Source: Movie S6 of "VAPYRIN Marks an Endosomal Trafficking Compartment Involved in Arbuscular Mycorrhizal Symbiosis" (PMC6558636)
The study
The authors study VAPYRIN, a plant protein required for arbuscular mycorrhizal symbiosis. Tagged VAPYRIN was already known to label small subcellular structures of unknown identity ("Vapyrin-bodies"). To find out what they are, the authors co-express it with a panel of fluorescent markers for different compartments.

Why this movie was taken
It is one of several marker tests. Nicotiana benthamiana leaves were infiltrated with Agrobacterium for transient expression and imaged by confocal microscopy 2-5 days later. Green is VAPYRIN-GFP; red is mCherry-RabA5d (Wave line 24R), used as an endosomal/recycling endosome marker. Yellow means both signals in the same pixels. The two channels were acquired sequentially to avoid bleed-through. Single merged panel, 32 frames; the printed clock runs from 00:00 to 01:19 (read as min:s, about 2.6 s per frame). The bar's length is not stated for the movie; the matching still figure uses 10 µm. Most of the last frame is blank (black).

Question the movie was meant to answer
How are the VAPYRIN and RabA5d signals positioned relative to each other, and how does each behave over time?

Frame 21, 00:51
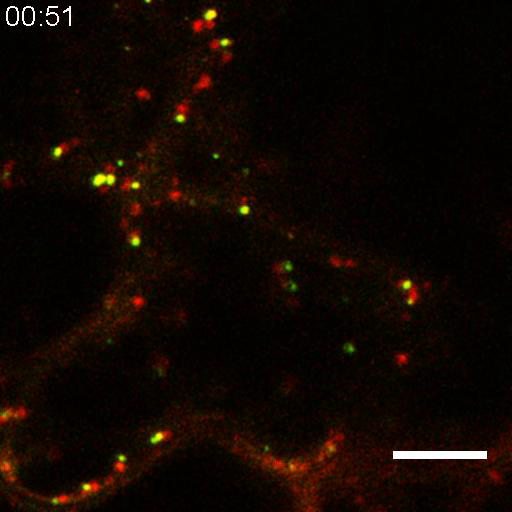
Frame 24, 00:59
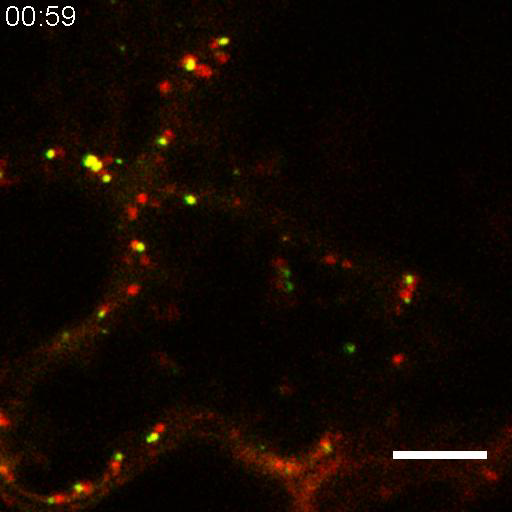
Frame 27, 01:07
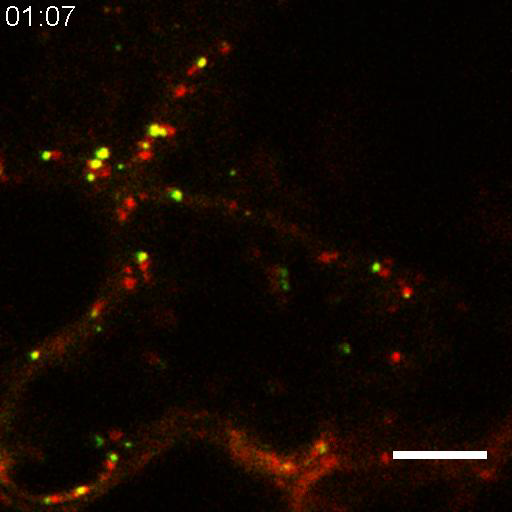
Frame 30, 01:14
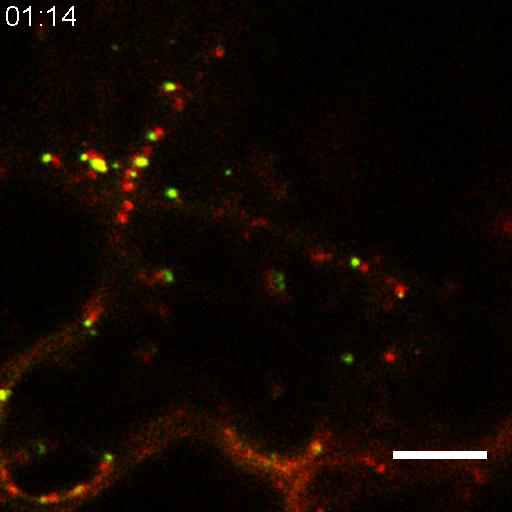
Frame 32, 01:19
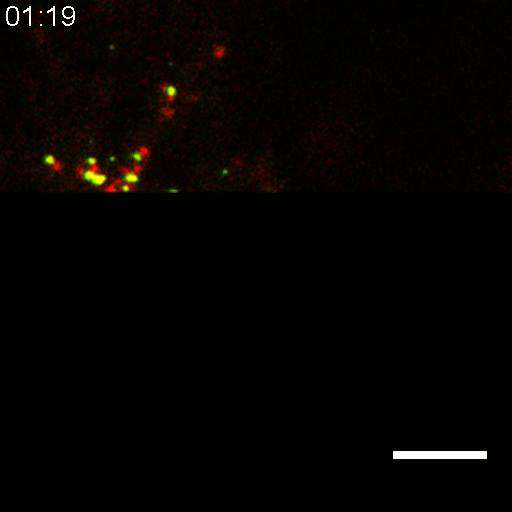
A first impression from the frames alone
An extra small VAPYRIN body appears beside the large body and persists: possible budding or fission. Frames: at frame 25 this stretch holds the large body and one slower paired body. At frame 26 three VAPYRIN spots lie together, and from frame 27 to frame 31 three separate bodies remain in line (small, large, paired), with no obvious nearby source at frame 25 for the small one. Inference: the large body may have shed a small one, or it was already a composite of touching bodies. The notes treat this only as exchange of members. A body could also have run in, or risen into focus, within the 2.6 s gap.

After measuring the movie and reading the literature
A small VAPYRIN spot joins a big one
In one event, a small VAPYRIN-labelled dot appears beside a large one between two frames and then persists, but the large dot shows no loss of signal, so the dot more likely ran in or came into focus than budded off.

The test that budding needs came out against it. If the large body had shed the small one, it should have lost about 7.5 thousand units of VAPYRIN signal. It did not: 24.8 thousand on average before, 28.0 after, and only 0.5 below frame 25 alone. The measurement could have seen such a change. Adding an artificial small body raised the fitted value by at least 5.8 thousand in every trial, and a real overlap and parting in Movie S3 showed a rise and a fall (24.9, 29.7, 20.9 thousand; one case). Decisive tests, namely unsaturated volumes or photoconversion, cannot be run on this file.

The observation itself is confirmed, as one event in one cell. At frame 25 the strand carries a large and a paired body. At frame 26 three bodies touch, and a small third one persists through frame 31 and at the cut edge of frame 32, with stable size. Between frames 26 and 27 it passes from behind the large body to well ahead of it, so its identity across that step is inferred from size.

Where it came from was not seen. Arrival from along the strand or from another focal plane is the best reading, about 65%. On the same strand one body is bright at frame 20 and has no successor within reach, and a small dot shows only in frame 23. In Movie S3 a body covers about 47 and then 79 pixels per frame, enough to come from outside the search radius. Unmatched appearances are a small but regular fraction of detections: 11 of 405 here, 13 of 298, 3 of 144 and 30 of 1055 in Movies S3, S4 and S5, though many are merged detections.

Evidence against this reading: no incoming body is visible at frame 25, first sight is in contact, and frame 25 is the brightest pre-event frame, as a hidden passenger would make it. A passenger already on board (about 20%) should also lower the signal on leaving, and it does not; two-component shape fits do not help, since a control body behaves the same. Budding stays at 10%, because the core is saturated and focus could have shifted.

The paper does not describe the event in the passages read. It mentions unresolved aggregates and stop-and-go motion, and its RabA5d stills, Fig 2f and S4b, show bodies of mixed size, some touching. Detachment and fragmentation of plant TGN is documented elsewhere (PMC7997971). What remains new is one small encounter, of low interest.

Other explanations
(a) Unresolved composite: the small body was already touching the large one at frame 25, about 20%. For: flux rise at frame 25; the paper says such aggregates may exist. Against: this too predicts a fall at parting and none is seen; two-Gaussian fits improve for the large body but equally for a control body. 
(b) True budding or fission, about 10%. For: appears in contact, no visible source. Against: no fall in flux or contour area. Not excluded: the large body could rise in focus at the same moment and hide the loss. 
(c) Identity error between frames 26 and 27: two different small bodies. A possible variant of the above, supported by the 32 px hop, opposed by matching flux and width; not given separate weight. 
(d) Noise, scan, codec or bleed-through, under 5%: it persists in 7 frames of the green channel at stable size.

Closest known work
PMC7997971 (opened by passages; nearest): 4D super-resolution imaging in Arabidopsis roots shows part of the TGN (SYP61, clathrin, VAMP721) detaching and fragmenting into small puncta, with intensity traces. Same kind of compartment; VAPYRIN not imaged; real fission shown there, not here. PMC6558636 (source, opened): unresolved aggregates and stop-and-go motion. PMC6599036 (opened by passages): VPY-GFP puncta in Medicago root hairs, mostly static, some mobile; no fission in the passages. PMC9445082 (opened by passages): VPY puncta static or mobile, not co-localizing with several endosomal markers; no fission in the passages. What is left as new: only one undocumented encounter between a small and a large Vapyrin-body.

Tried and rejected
Budding by flux loss: tested, came out against. Composite by shape: two Gaussians fit better but also in the control body. Composite by flux loss: came out against as well, so my earlier preference for a pre-existing cluster was lowered. Contour area alone: weak for a centred small body. Source search at frame 25: no clear peak; green over the upstream red lobe reaches 50. Movie S3 frames 12-14 as a merge: rejected, the 21.7k arrival did not add to the resident body (26.8k, then 30.8k and 28.6k), so it probably moved on. Linker counts as division rates: rejected; in 7 of 11 main-movie appearances a body lay within 18 px in the previous frame, often a merged detection. Tests that cannot be run: volumes, unsaturated intensity, photoconversion.

